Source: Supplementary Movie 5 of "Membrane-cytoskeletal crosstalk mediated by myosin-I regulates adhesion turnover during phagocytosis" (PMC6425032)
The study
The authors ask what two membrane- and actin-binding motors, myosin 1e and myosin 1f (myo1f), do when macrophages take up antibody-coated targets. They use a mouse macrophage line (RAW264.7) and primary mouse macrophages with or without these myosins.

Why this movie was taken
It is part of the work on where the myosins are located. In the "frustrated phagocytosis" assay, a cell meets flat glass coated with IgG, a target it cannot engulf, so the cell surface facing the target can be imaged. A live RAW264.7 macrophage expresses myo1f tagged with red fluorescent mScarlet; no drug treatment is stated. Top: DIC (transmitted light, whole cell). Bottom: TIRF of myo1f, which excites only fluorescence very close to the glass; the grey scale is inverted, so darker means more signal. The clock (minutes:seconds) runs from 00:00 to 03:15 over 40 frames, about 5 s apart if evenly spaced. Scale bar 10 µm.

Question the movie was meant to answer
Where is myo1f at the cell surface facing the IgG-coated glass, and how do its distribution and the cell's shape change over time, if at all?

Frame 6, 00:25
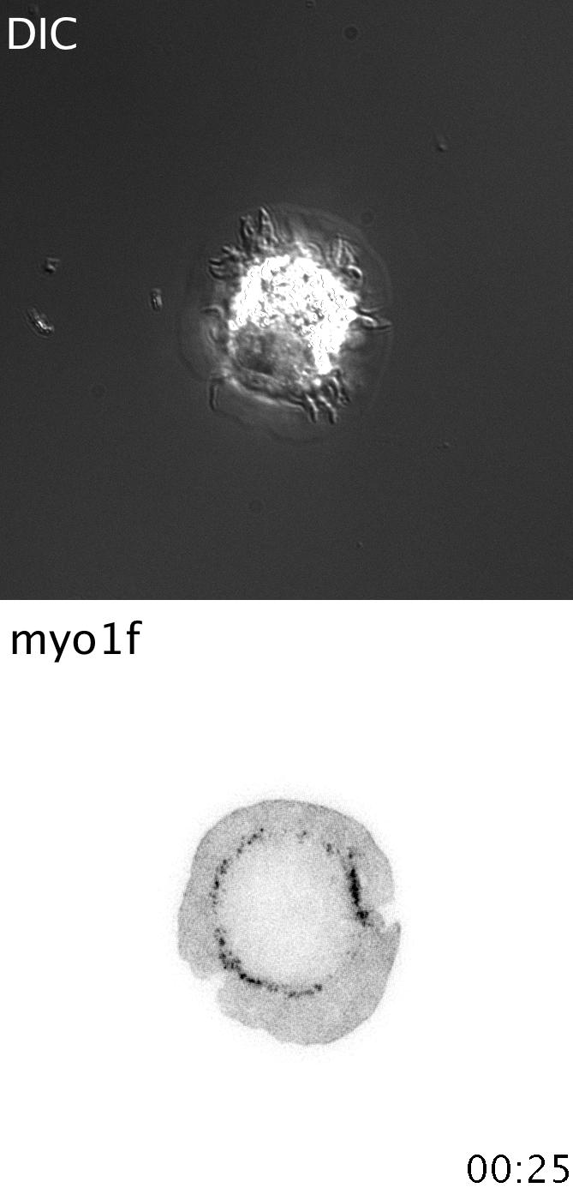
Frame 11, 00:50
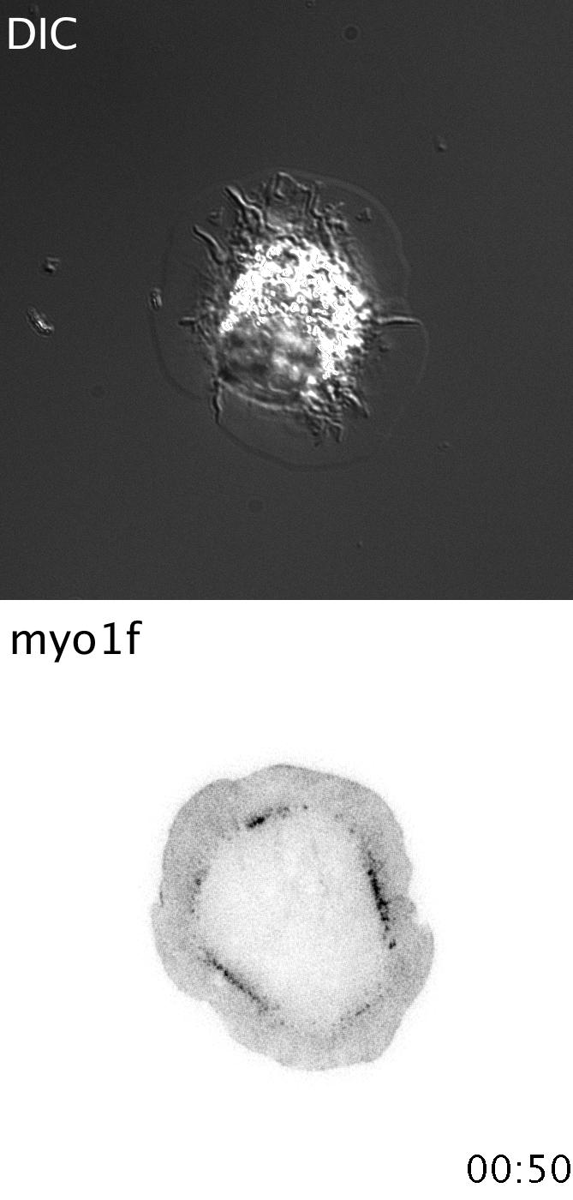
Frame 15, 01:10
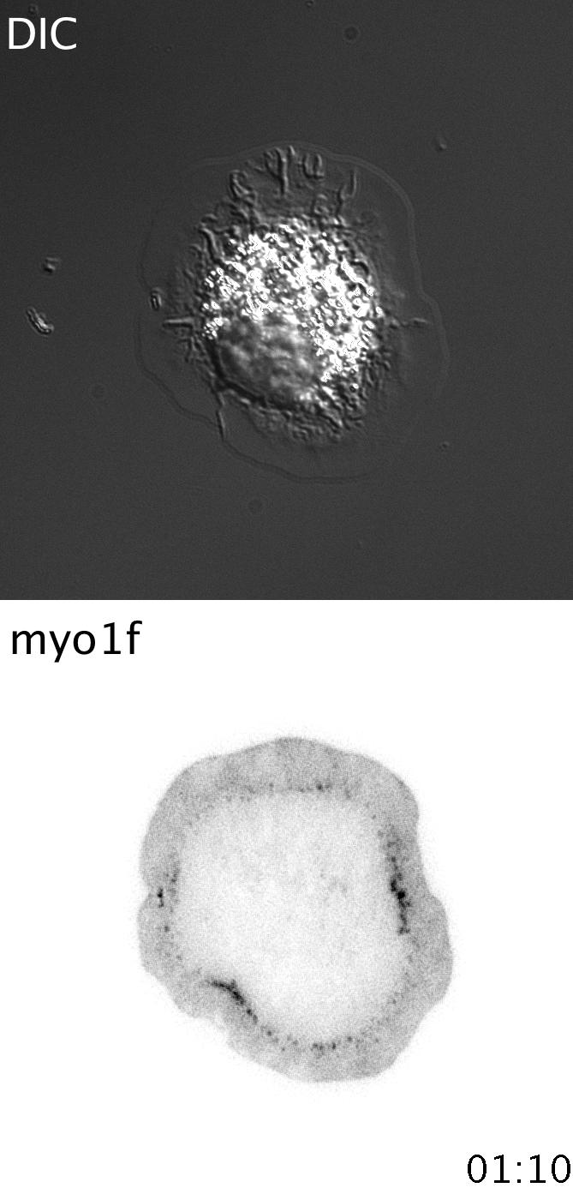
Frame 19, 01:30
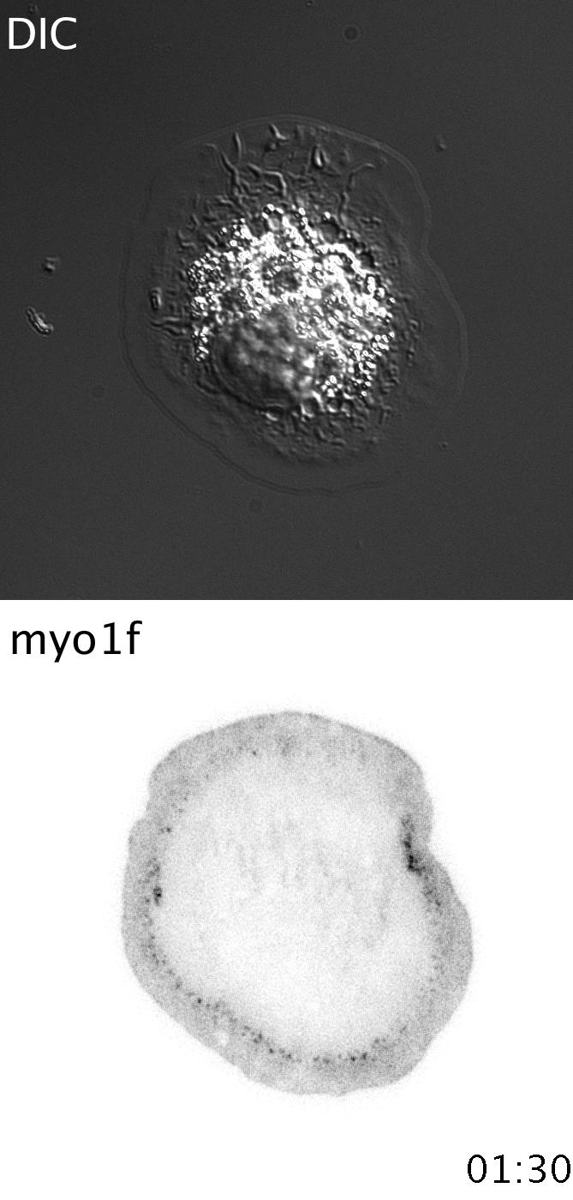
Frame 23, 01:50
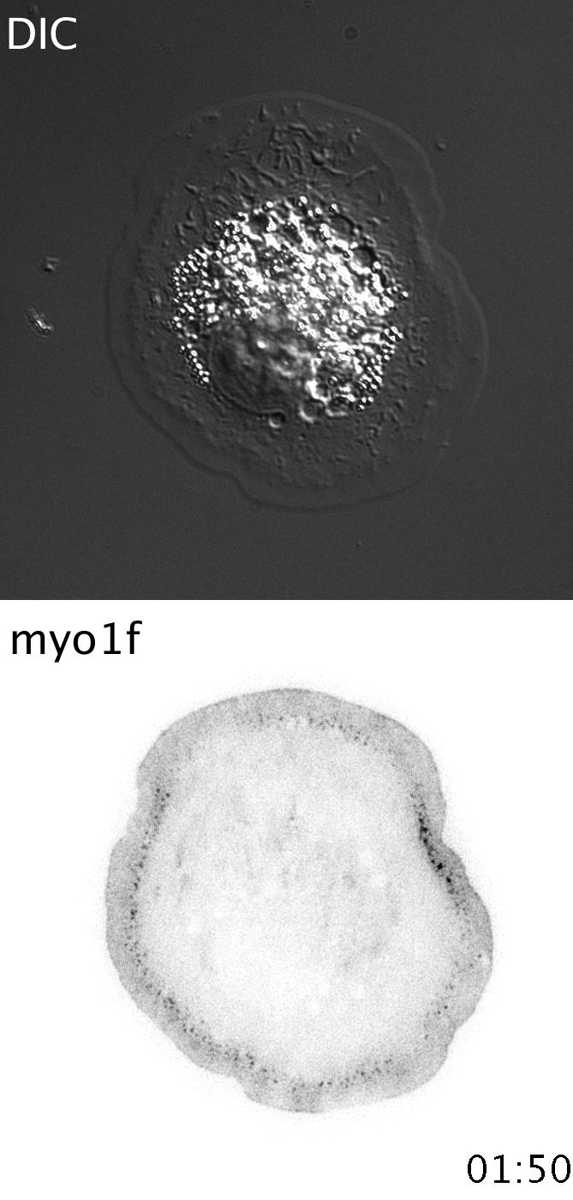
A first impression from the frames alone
The puncta ring sits on a step where diffuse myo1f drops, so it may mark a boundary between two membrane or cortex states. Seen: at 00:00 diffuse myo1f covers most of the contact, only somewhat weaker centrally. By 00:10-00:25 the centre is clearly dim and a rather sharp step separates it from the outer band. Puncta lie mostly at this step and travel with it to the end. Known: in phagocytic cups, actin and PI(4,5)P2 are cleared from the base as the rim advances, and class 1 myosin tails bind acidic phospholipids. Inference: the puncta may form where a lipid or actin domain ends, with the boundary travelling outward, rather than being independent adhesions that happen to form a circle. The alternatives are membrane rising off the glass inside the ring and simple loss of dense cortex there.

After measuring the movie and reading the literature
Myosin spots ride a myosin band's inner shoulder
As one macrophage spreads on antibody-coated glass, myosin 1f is lost from the middle of the contact but kept in an outer band, with its bright spots travelling outward on the inner part of that band; membrane signals in other cells mostly do not show the same loss, so this fits the known cleared centre behind an actin wave better than the cell lifting off the glass, but the cause is untested.

When this one macrophage lands on IgG glass, myo1f at first covers most of the contact. Within 25 s the centre loses it: the core/band ratio of diffuse signal, puncta masked, falls from 0.72 to 0.36 and later settles at 0.25-0.31. The band brightens while the core dims in these first frames, so bleaching is not the reason. The dim territory grows from 110 to about 2500 um2 as the cell spreads. The first reader's observation stands with two corrections. The drop is graded over several um in the processed movie, and puncta sit 2-3 um outside its half-level, on the band's inner shoulder, with 0-9% inside in 14 of 14 frames. A tighter link is not supported: in 4 of 14 frames, all from 28 on, fewer puncta lie in the near-contour window than a uniform band would give, and aligned profiles match random band pixels after frame 18.

What kind of boundary is it? First, what is missing: no cell in the set carries myo1f with F-actin, or a lipid sensor, in this assay as a movie. Membrane loss can be tested. In Movie 6, in 7 of 7 frames of one cell, FcR inside is 1.19-1.95 of the band while myo1f is 0.20-0.30. In one dKO cell FM 4-64 does not fall with actin across the ring, and in one WT cell and the Fig 7d cell membrane is dimmer at the puncta and brighter inside. Counter-evidence: FcR is dimmer in parts of the Movie 7 interior, FM 4-64 sinks deep inside Movie 16 at later frames, and myo1g dims inside the ring of Supp Fig 5d. So simple lifting is unlikely as a whole explanation, not excluded.

An actin-cortex boundary fits best: the puncta are FcR-actin adhesions of a travelling wave that the paper describes as cleared of prominent cortical actin. Yet in Fig 3d actin is only intermediate inside the ring. A lipid boundary is untested on flat glass. Mutants lean against it as the main cause for myo1e: TH1 is dispensable, TH2 and actin binding are not; PI3K inhibition did not significantly lower myo1f at bead cups. The contrast with 'independent adhesions' is a false choice: the puncta are adhesions organised by a wave.

The paper prints the step (Fig 3a, Supp Fig 5d) without discussing it in the passages read. Class 1 myosin on actin waves is established in Dictyostelium (PMC3991602). A new case of a known kind, modest interest.

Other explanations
(1) Lipid-domain boundary as main cause, about 0.2, also possible as co-factor. For: myo1e lacking lipid-binding TH1 is more cytosolic; short-tailed myo1c is absent from the myo1e cup area (1 cell) and myo1g dims gradually inside a myo1f ring (1 cell); myo1f colocalised with the PIP3 sensor in about 75% of bead cups. Against: for myo1e, TH1 deletion keeps wave localisation whereas TH2 deletion or T119I loses it; PI3K inhibitor did not significantly lower myo1f at bead cups, though it lowered myo1e. No test on flat glass. (2) Membrane rising inside the ring, about 0.1: against, FcR (Movie 6), FM 4-64 (Movies 15, 16) and PM marker (Fig 7d), which place lifting around puncta; for, the FcR and FM 4-64 dimming in parts of Movies 7 and 16 and the myo1g dimming. (3) Cytosolic myo1f in a thicker band, about 0.05: no soluble control. (4) Bleaching or scaling, about 0.03: band rises as core falls, frames 1-6. (5) Independent adhesions with no shared boundary, about 0.02: 0-9% of puncta inside the contour.

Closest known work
Nearest: PMC6425032 (source, opened): ring, actin and FcR partners, cleared cortex; what remains is the measured diffuse myo1f drop and the 2-3 um offset of the puncta. PMC3991602 (opened, passages): Dictyostelium myosin IB on actin waves needs membrane-binding and actin-binding tail sites and is enriched at membrane and wave front; different species, no FcR. PMC13142426 (opened, passages): 2026 preprint, Myo1e/f on podosomes and inner surface of the phagocytic ring on beads; no diffuse step in passages read. PMC2851664 (abstract only): Dictyostelium waves with myosin-IB at the front near the membrane. PMC6405992 (abstract only): cortex disassembly in IgE-stimulated RBL cells. The source's ref 32 on waves was not found in the collection and not read.

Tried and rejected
Distance-from-edge profiles blur the step because ring and edge are not concentric. Angular two-level fits gave grid-quantised widths, not used. Punctum-aligned profiles beat random band pixels clearly only in frames 4-14; half-levels noisy, not used. First contour script crashed; rerun in a check. Movie 15 profile comes from a cropped, asymmetric, fringed cell and is qualitative. Movie 7 was judged by eye.

